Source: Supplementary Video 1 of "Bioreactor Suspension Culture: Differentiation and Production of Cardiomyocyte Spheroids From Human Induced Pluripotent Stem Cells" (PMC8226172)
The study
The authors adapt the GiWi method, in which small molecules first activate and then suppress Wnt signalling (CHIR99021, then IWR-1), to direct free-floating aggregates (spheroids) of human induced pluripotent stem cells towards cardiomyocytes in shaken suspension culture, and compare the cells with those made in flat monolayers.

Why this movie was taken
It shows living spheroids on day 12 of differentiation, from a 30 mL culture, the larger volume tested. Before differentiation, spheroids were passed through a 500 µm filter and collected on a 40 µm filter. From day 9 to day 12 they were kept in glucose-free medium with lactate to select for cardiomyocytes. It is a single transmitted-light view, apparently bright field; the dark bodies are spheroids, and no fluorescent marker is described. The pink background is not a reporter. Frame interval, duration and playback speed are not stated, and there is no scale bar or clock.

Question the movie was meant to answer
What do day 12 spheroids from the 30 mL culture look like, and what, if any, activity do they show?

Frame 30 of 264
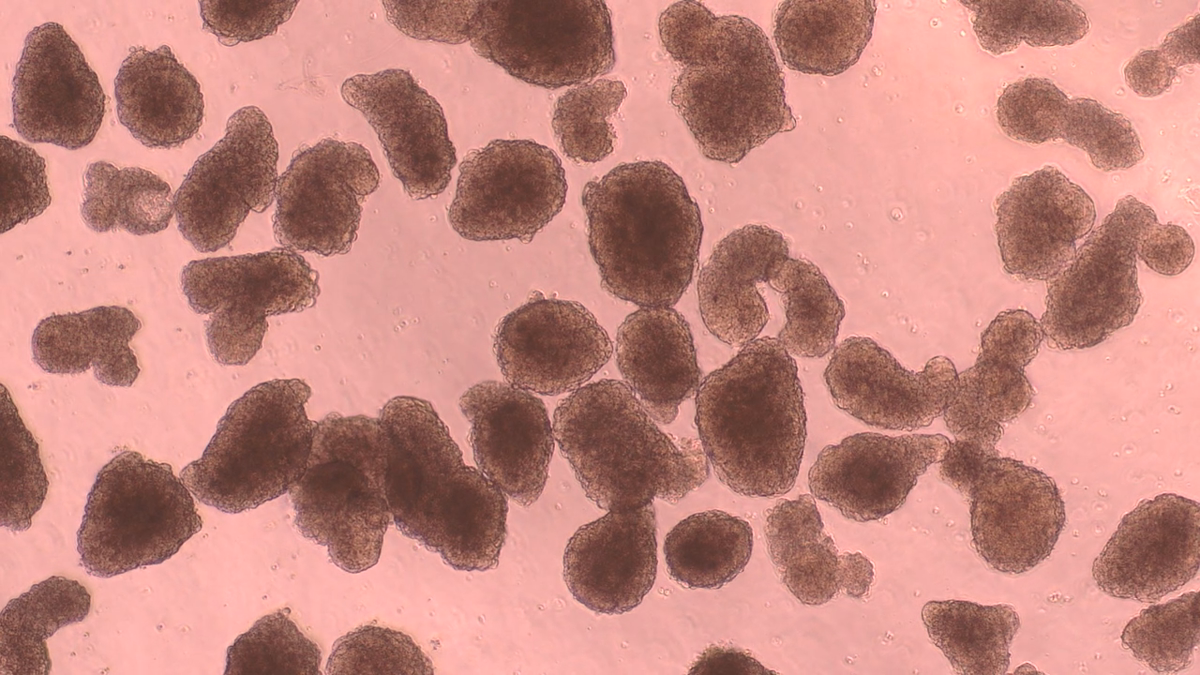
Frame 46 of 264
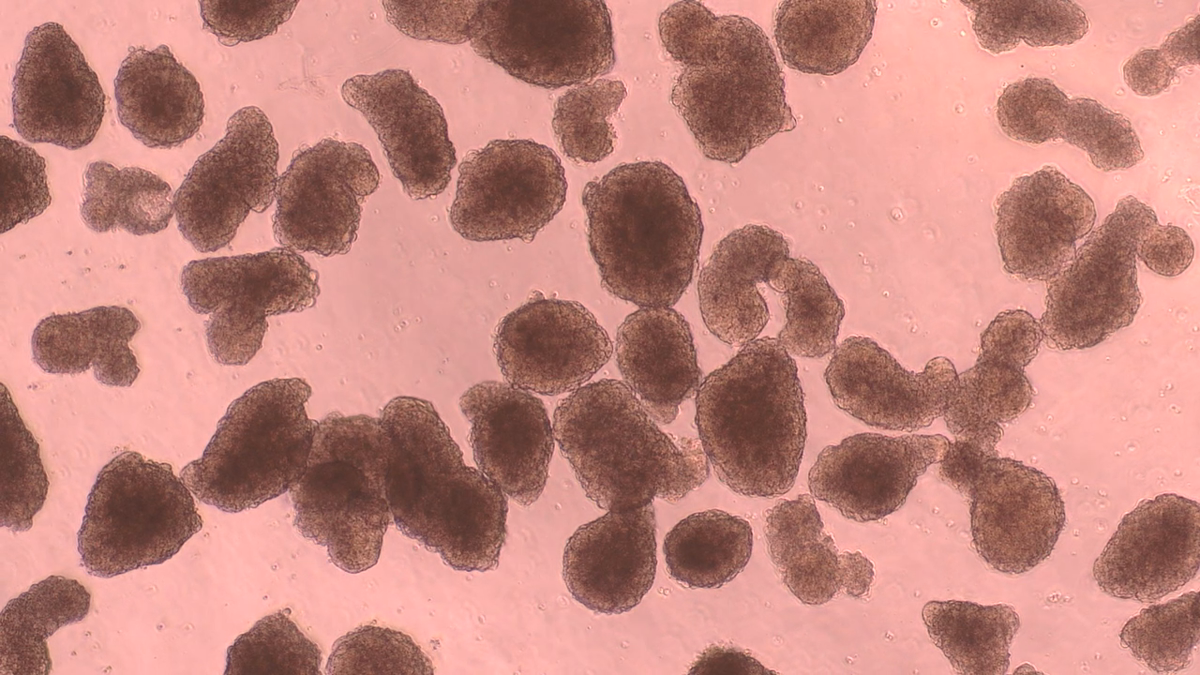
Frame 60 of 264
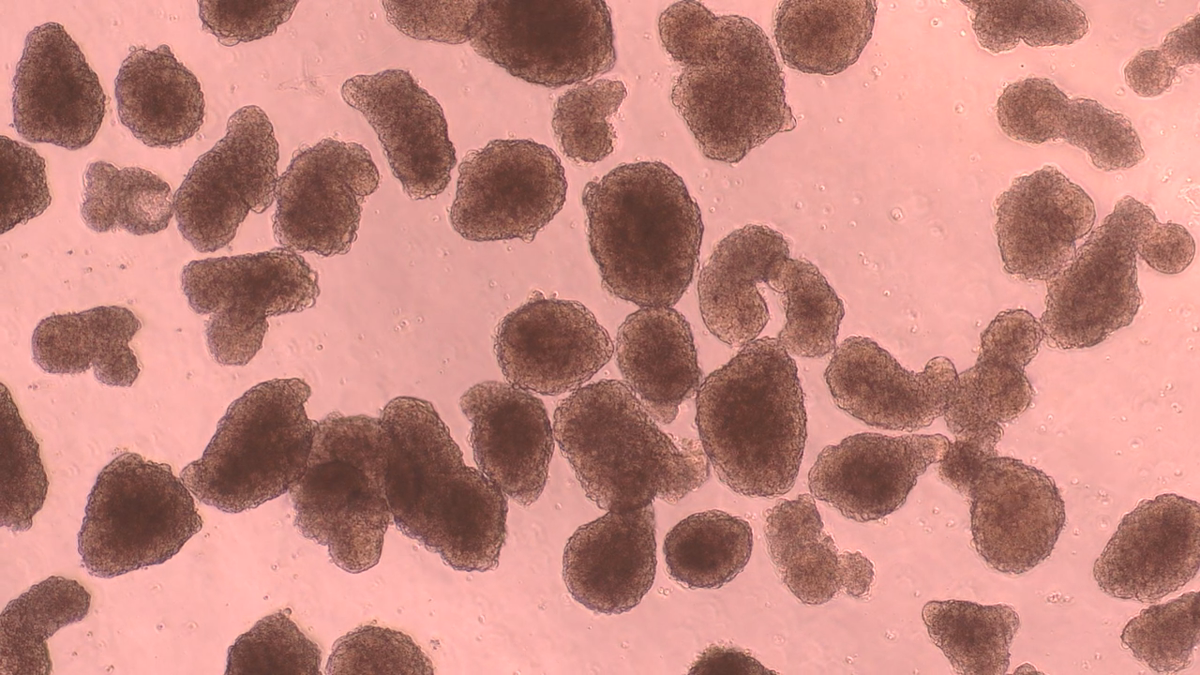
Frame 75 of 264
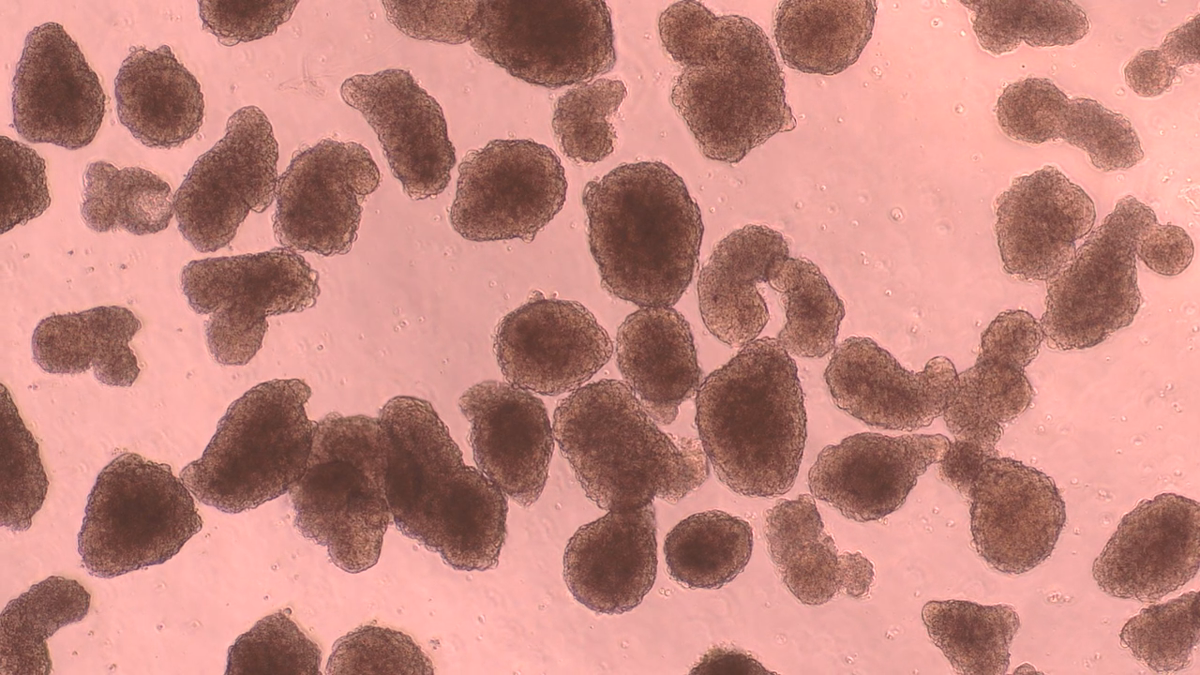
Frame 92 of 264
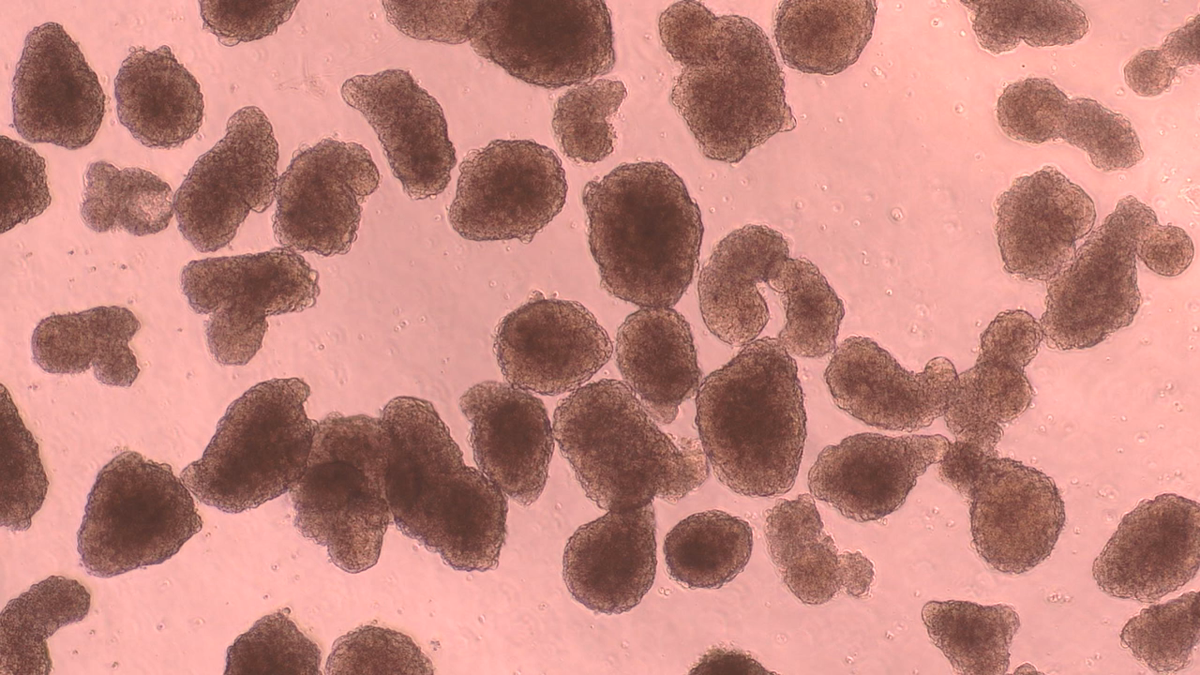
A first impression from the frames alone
The pale tip has unusually uneven beat intervals, perhaps modulated by the cluster's own beats. The tip's noted beats (near 20, 57, 102, 142, 187, 228) give intervals of about 37, 45, 40, 45 and 41 frames, more variable than the frame or two typical of other bodies here. The shortest interval is the only one in which the adjoining cluster (beats near 16, 66, 113, 162, 210, 259) does not contract. This resembles modulated parasystole, known from cardiac physiology, in which a protected pacemaker is delayed or advanced by subthreshold current from its neighbour according to phase. The alternation could also be intrinsic to the tip, or the onsets could be blurred by the cluster dragging the tip.

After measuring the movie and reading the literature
The pale tip's uneven beat is mostly overlap
In this one pale tip of a heart-muscle cluster, all five intervals between beat onsets are about 42 to 43 frames, and the uneven rhythm seen by eye appears only when one times the later, larger part of the movement, where the neighbour's contraction overlaps the tip's.

Two tests that the coupling idea needs cannot be run here: voltage or calcium signals, and separating the tissues. What follows is movement only, from one tip, six beats and five intervals.

The first reader saw uneven beats in the pale tip (37, 45, 40, 45, 41 frames) and suggested that the adjoining cluster modulates them. The tip does have its own rhythm: 42.4 frames against 48.5 for the cluster.

How even it is depends on which part of the beat is timed. The first departure from rest is regular: 5 of 5 intervals lie between 42.0 and 42.9 frames, SD 0.38, and four thresholds give SD 0.27-0.54. Artificial changes of one and two frames are read back in all five intervals. Seven bodies elsewhere give SD 0.45-1.53.

Later parts of the beat are less even. The dominant-motion detector used on those seven bodies reads 36, 43, 42, 42, 43 on the tip, SD 2.95. So the short first interval is really in the pixels, although the later alternation is not. Internal shear also shows a shorter first interval (40.6-41.4) and a longer second (43.1-45.0), SD 1.15-2.16, and area strain is noisier still.

Beat 1 is where the two tissues overlap most in time: the tip starts at 12.5 and the cluster at 15.1. The most likely account is that the cluster's pull delays and distorts the tip's main swing on that beat. This is inferred; the shear result means that real variation in the upstroke is not excluded.

The specific argument for modulation fails. The first interval was said to hold no cluster beat; in fact 5 of 5 hold one, at phases 0.06-0.65. Onset intervals do not follow phase (slope 0.71 frame per cycle, interval -2.06 to 3.48; p = 0.48); the half-rise trend is steeper but also not significant (r = 0.67, p = 0.21). Cluster intervals do not follow tip phase either. With five points this is weak evidence of absence, and coupled spheroids can ignore early stimuli.

The source paper reports no rhythms in the text searched, its five figures or its supplement. Independent beating of neighbouring human cardiac spheroids is known, and fused ones synchronise. I would not pursue this: no modulation is shown, the onsets are regular, and the visible unevenness is best read as overlap of two movements.

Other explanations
1) Modulated parasystole: about 6%. Onset intervals do not follow cluster phase: slope 0.71 frame per cycle, 95% interval -2.06 to 3.48, p = 0.48; half-rise slope 1.93 (-1.99 to 5.86), r = 0.67, p = 0.21; n = 5. This is weak power, and early-phase stimuli can have negligible effect even in coupled spheroids, so absence at phases 0.06-0.65 does not exclude coupling. The reverse test, tip beats at cluster phases 0.30-0.80, shows no trend either (p = 0.90 and 0.71).
2) Intrinsic alternation of the tip: about 5%. Onsets do not alternate; some strain markers do vary but not as a consistent alternation.
3) Uneven file timing: minor. Duplicates exist but shift a beat by about a frame.
4) Tip only dragged by the cluster: rejected, since its period is different.

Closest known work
Nearest: PMC8313529 (opened by passages): pairs of human iPSC cardiac spheroids, not in direct contact, beat independently (0.86 and 1.54 Hz) until compressed, then synchronise. Same: separate rhythms side by side. Differs: here the tissues overlap in view. Nothing is left as new beyond that detail.
PMC12900431 (opened): phase response curves of hiPSC-CM spheroids and a modulated parasystole model, discontinuity at phase 0.38-0.71. It is the proposed mechanism; this movie gives no measurable sign of it.
PMC5929561 (opened by passages): fused cardiac spheroids become synchronised within 7 h; these are not synchronised.
PMC6773847 (opened by passages): mean CV 0.030 for beat intervals of hiPSC beating clusters; the tip's onset CV is 0.009-0.016.
PMC8178324 (not opened; title and opening only): synchronised intervals in cardiomyocyte clusters.

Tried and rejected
Regressing out cluster motion: left steps at cluster beats, not used. Unique-frame time: less regular. Whole-field block activity: mixes contraction and relaxation, used only to choose comparison bodies. Area strain: SD up to 3.04 and inconsistent between boxes, not used for timing but reported. Frame-insertion test, +3 in interval 1: read -0.69, a failed case. Search for coupled heart-cell aggregates returned nothing relevant. In my first version I called the finding 'not real' without applying the comparison-body detector to the tip; that test reproduced the short first interval and changed my verdict.

